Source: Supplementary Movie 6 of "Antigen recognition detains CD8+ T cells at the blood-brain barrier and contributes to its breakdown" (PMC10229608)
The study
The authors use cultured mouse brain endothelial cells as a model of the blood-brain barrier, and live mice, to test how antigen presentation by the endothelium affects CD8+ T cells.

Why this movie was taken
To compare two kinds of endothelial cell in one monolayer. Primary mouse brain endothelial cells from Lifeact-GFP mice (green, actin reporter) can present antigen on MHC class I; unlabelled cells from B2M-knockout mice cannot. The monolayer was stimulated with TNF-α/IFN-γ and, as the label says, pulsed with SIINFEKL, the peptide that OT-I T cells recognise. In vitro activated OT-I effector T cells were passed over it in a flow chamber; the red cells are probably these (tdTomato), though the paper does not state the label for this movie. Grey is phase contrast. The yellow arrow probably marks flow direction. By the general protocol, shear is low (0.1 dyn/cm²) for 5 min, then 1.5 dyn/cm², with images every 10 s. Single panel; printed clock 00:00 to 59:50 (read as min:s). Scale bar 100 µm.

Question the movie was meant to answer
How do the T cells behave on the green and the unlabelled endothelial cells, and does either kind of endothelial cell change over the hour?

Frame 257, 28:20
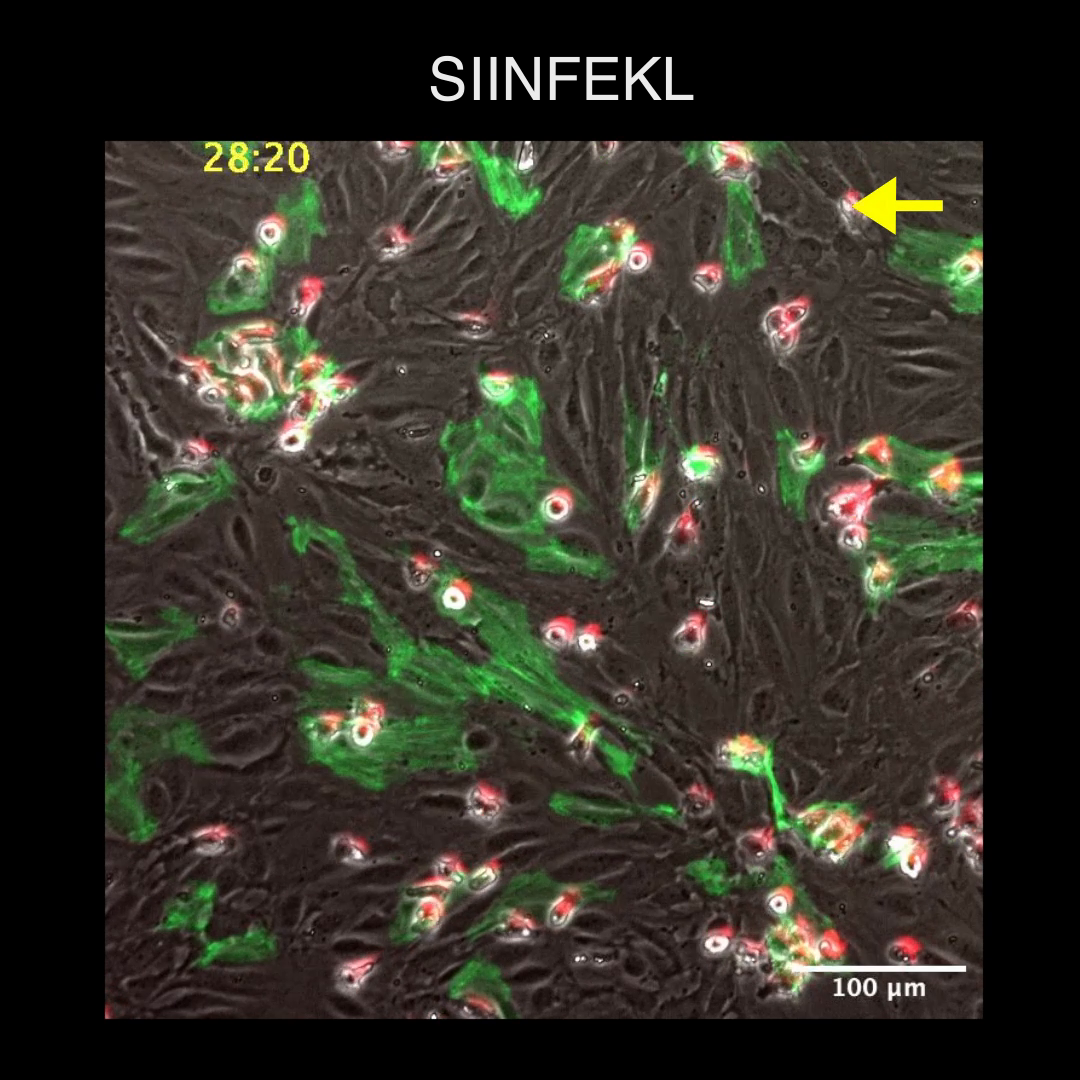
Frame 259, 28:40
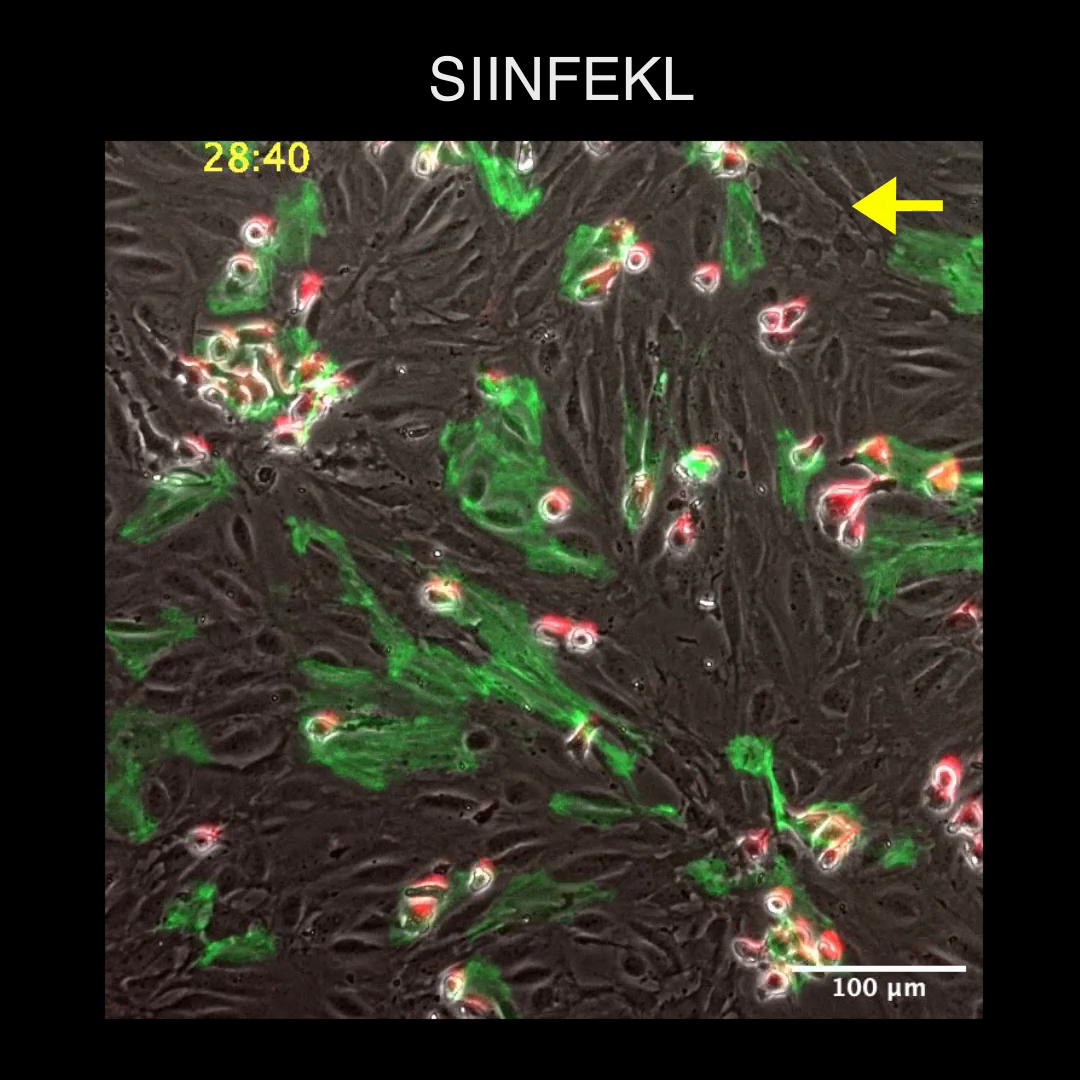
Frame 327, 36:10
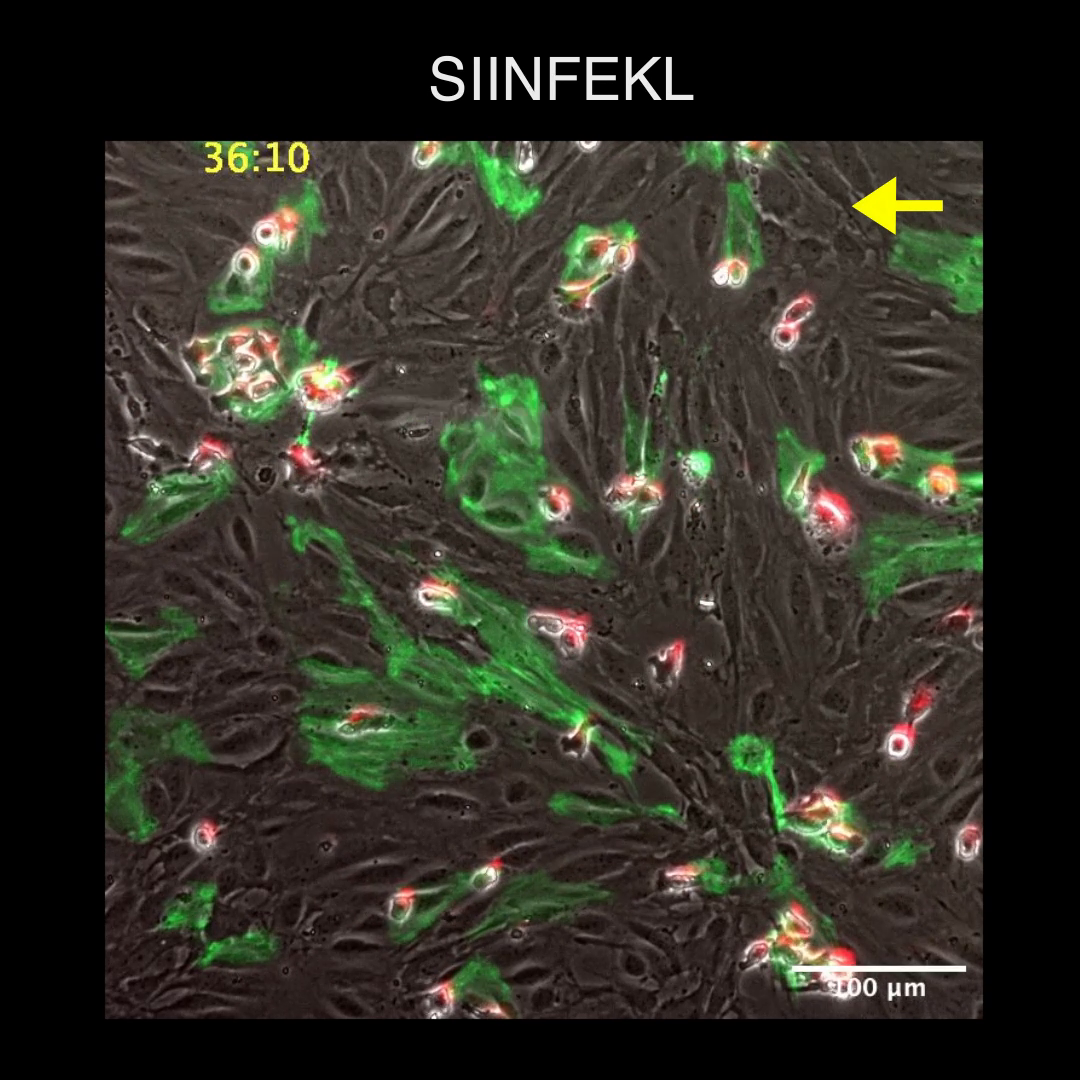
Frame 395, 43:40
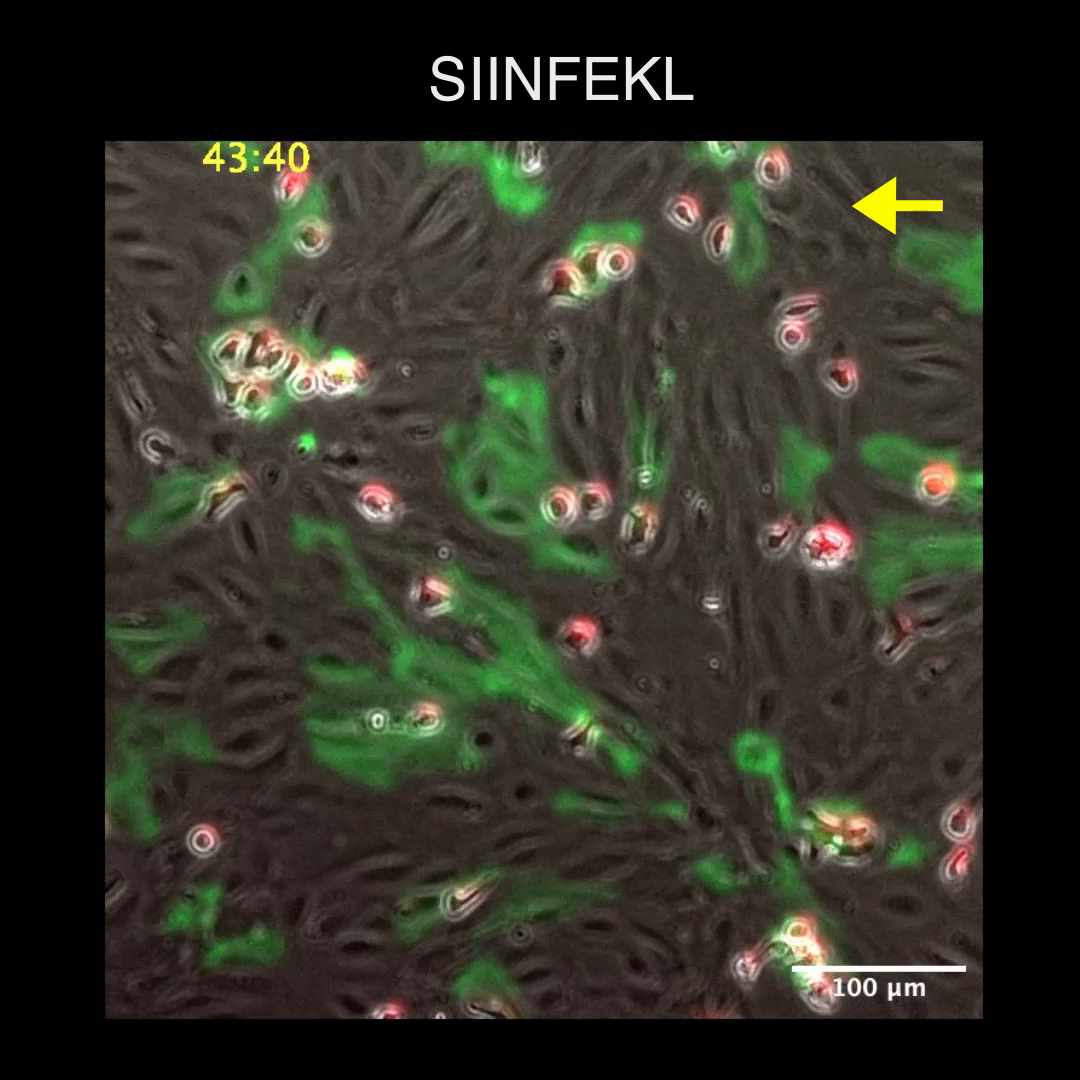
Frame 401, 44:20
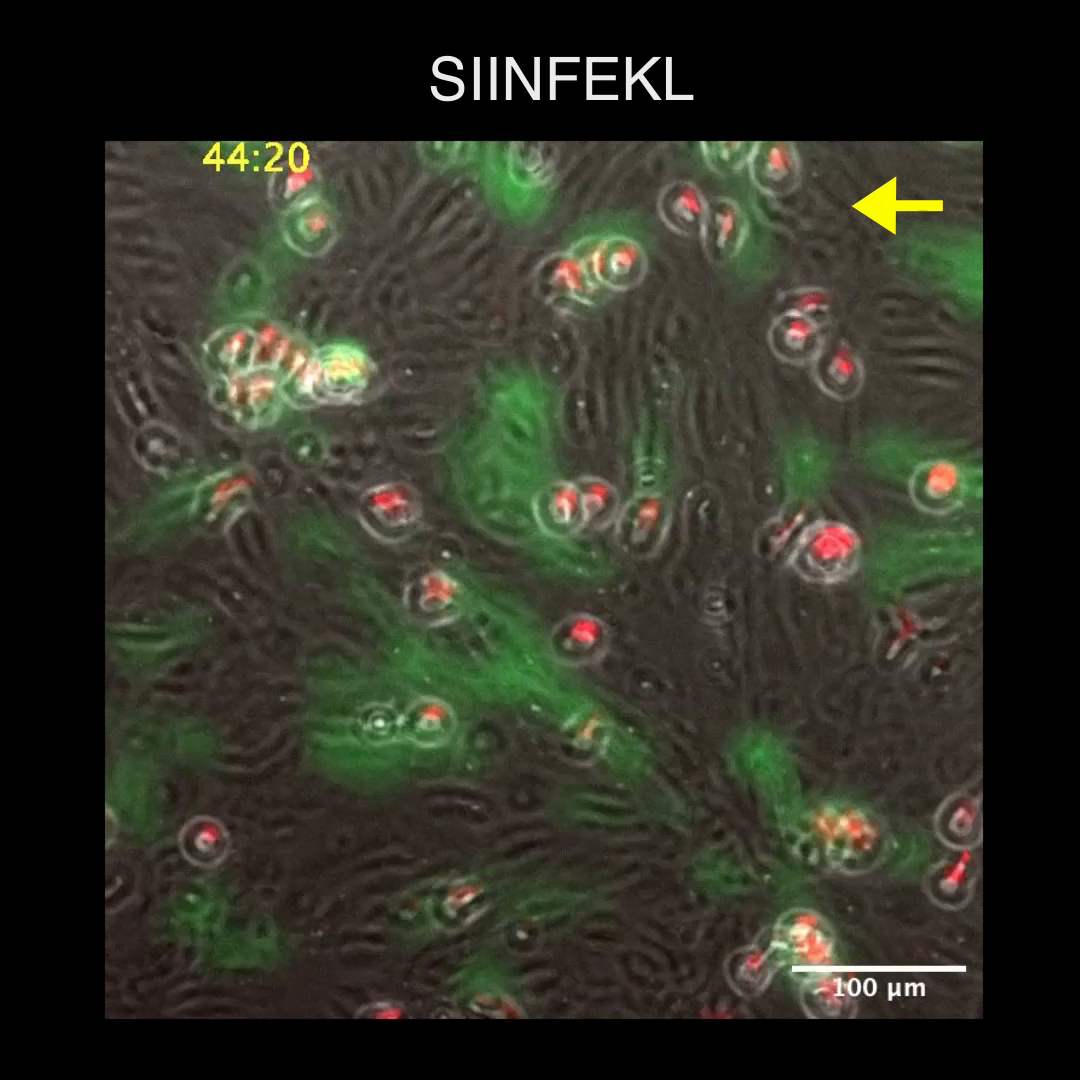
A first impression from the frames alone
Lifeact breaks into puncta in one antigen-competent cell long after most of its T cells left. Seen: the cell loses its two T cells in the 28:30 detachment and is still smooth at 44:40. By 52:10 its Lifeact is punctate with phase-bright granules, and by 59:50 there are clumps along one edge, while its neighbour stays smooth. This end state differs from the contraction of the spindle cell: it fragments while still spread. My notes may overstate the contact-free interval, because the sheets at 39:10-47:40 show one T cell lying along or beside this GFP pair before it moves away downstream. Established: cytotoxic hits can be sublethal and add up. Inference: this is either delayed injury that becomes self-sustaining, or a second brief contact that tips a primed cell. Those two mechanisms are different.

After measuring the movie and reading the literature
One vessel cell's actin breaks up after attack
In one movie, one brain blood-vessel cell kept its normal shape and smooth actin label after its attacking T cells were swept off, then the label broke into specks about 17 to 24 minutes later, although a small T cell fragment still clung to its edge; whether the cell was dying was not tested.

Limits first. This is one cell in one movie. There is no death marker, no perforin or granzyme test and no Lifeact control without peptide, and none can be had from these files.

What is seen. Two Lifeact-GFP endothelial cells lie side by side in the lower middle of the field, both with T cells on them from about 5 min. At about 28:30 many T cells are swept off. The right cell loses both of its T cells; the left keeps some until about 52 min. The right cell stays spread and smooth. Faint mottling is visible by eye at about 46 min, puncta are clear by 51-52 min, and bright clumps are there at the end. Green-only granularity is clearly up by 49-51 min and ends at twice its post-refocus value. Luminance texture leaves its earlier range at 52:10 and ends 1.36 times higher, the largest relative rise of 21 measurable GFP objects. So the delay is 17 min by eye and 21-24 min measured.

What qualifies it. The right cell is not the grainiest in absolute terms, and the smooth-looking neighbour also rises 17% in green granularity. The feared second contact did not happen: that T cell stays on the neighbour, at least 8 µm away. But a tdTomato-positive fragment of roughly 30 µm² stays at the cell's lower edge from about frame 270 to 525, through the onset. The neighbour carries a similar fragment, so a fragment alone is not sufficient; with one comparator, it is not excluded.

What it means. The likeliest reading is late outcome of ordinary T cell killing begun before 28:20. The source paper shows granzyme B-dependent disruption and caspase activity in this system and states that Lifeact cells are eventually destroyed. Its Fig. 4 and movie caption do not show this sequence. Three GFP cells speak against a simple rule: the neighbour had more contact and did not break up; the top cell was T cell-free after about 24 min and did not; the edge cell lost its visible T cell in the same surge and is not punctate. Integrated GFP is kept and the footprint falls 11%, so gross leakage is unlikely by 59:50. Death, granzyme action and early commitment are inferred.

Standing. The nearest paper opened, PMC8410835, uses 1 h to 1-2 h between last perforin event and tumour cell death, so a delay is already known. What is left is a single-cell description in spread endothelium: a new case of a known kind, of modest interest. Movie 4 shows fragmenting cells only under continuing T cell load, so it is not a repeat.

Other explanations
1. T cell remnant left at detachment keeps injuring the cell (about 15%). For: tdTomato-positive remnant at this cell's margin through onset. Against: the neighbour has a 31-44 µm² remnant from about frame 385 and looks smooth; that is 1 comparator, so not excluded. Contents of the remnant were not tested.
2. Reversible actin remodelling or stress, not death (about 7%). For: no death marker, GFP kept. Against: one-way to the end; but the recording ends within 8-14 min of the onset.
3. Mechanical damage at the 28:30 flow surge (about 5%). For: the same event removed the T cells. Against: smooth for at least 17 min afterwards; 1 edge cell that lost a T cell in the same surge is not punctate. I did not count all GFP cells that lost T cells.
4. Second brief contact by an intact T cell (about 3%). Against: none overlaps the cell after 28:40.
5. Focus, bleaching or compression artefact (about 2%). Against: background and three other cells do not follow it after registration, though the left cell rises modestly in green.
6. Additive sublethal hits versus one lethal hit with a slow course: not separable here; no perforin or calcium reporter.

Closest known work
PMC8410835 (opened in part), nearest: OT-I and other CTL on tumour cells; sublethal perforin hits add up; 1 h (MEC-1/OVA) or 1-2 h (B16F10/OVA) between last perforin event and death used as cutoffs. Same: death can come well after the last hit. Different: tumour cells, many events, perforin readout.
PMC10229608 (opened), source: general destruction of Lifeact-GFP cells, no timing against T cell loss.
PMC7386628 (opened in part): simulations of delayed, multiple-hitting killing.
PMC4457820 (opened in part): CD8 T cells kill brain endothelial cells in vitro, photographed after 20 h.
PMC13742144, PMC8873490, PMC7519227 (abstract openings only): endothelial death in malaria; attack particles.
Left as new: only the single-cell description, in spread endothelium, of actin label breaking up after intact T cells were gone. I found no paper showing it in a limited search.

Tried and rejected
Unregistered coarse texture showed the rise but was noisy; replaced by registered fine texture and green-only granularity. Late second contact by an intact T cell: rejected. Focus or shift artefact: rejected. Contact dose as predictor: fails. Other GFP cells as repeats: the edge cell and a large GFP cell with granules beside its T cell do not show whole-cell puncta. Withdrawn from my first draft: that GFP cells in general losing T cells in the surge stay smooth (only 1 such cell was checked), and that 17-22 min is a measured delay (17 min is by eye). First unmixing script ran out of memory, rerun in a check.

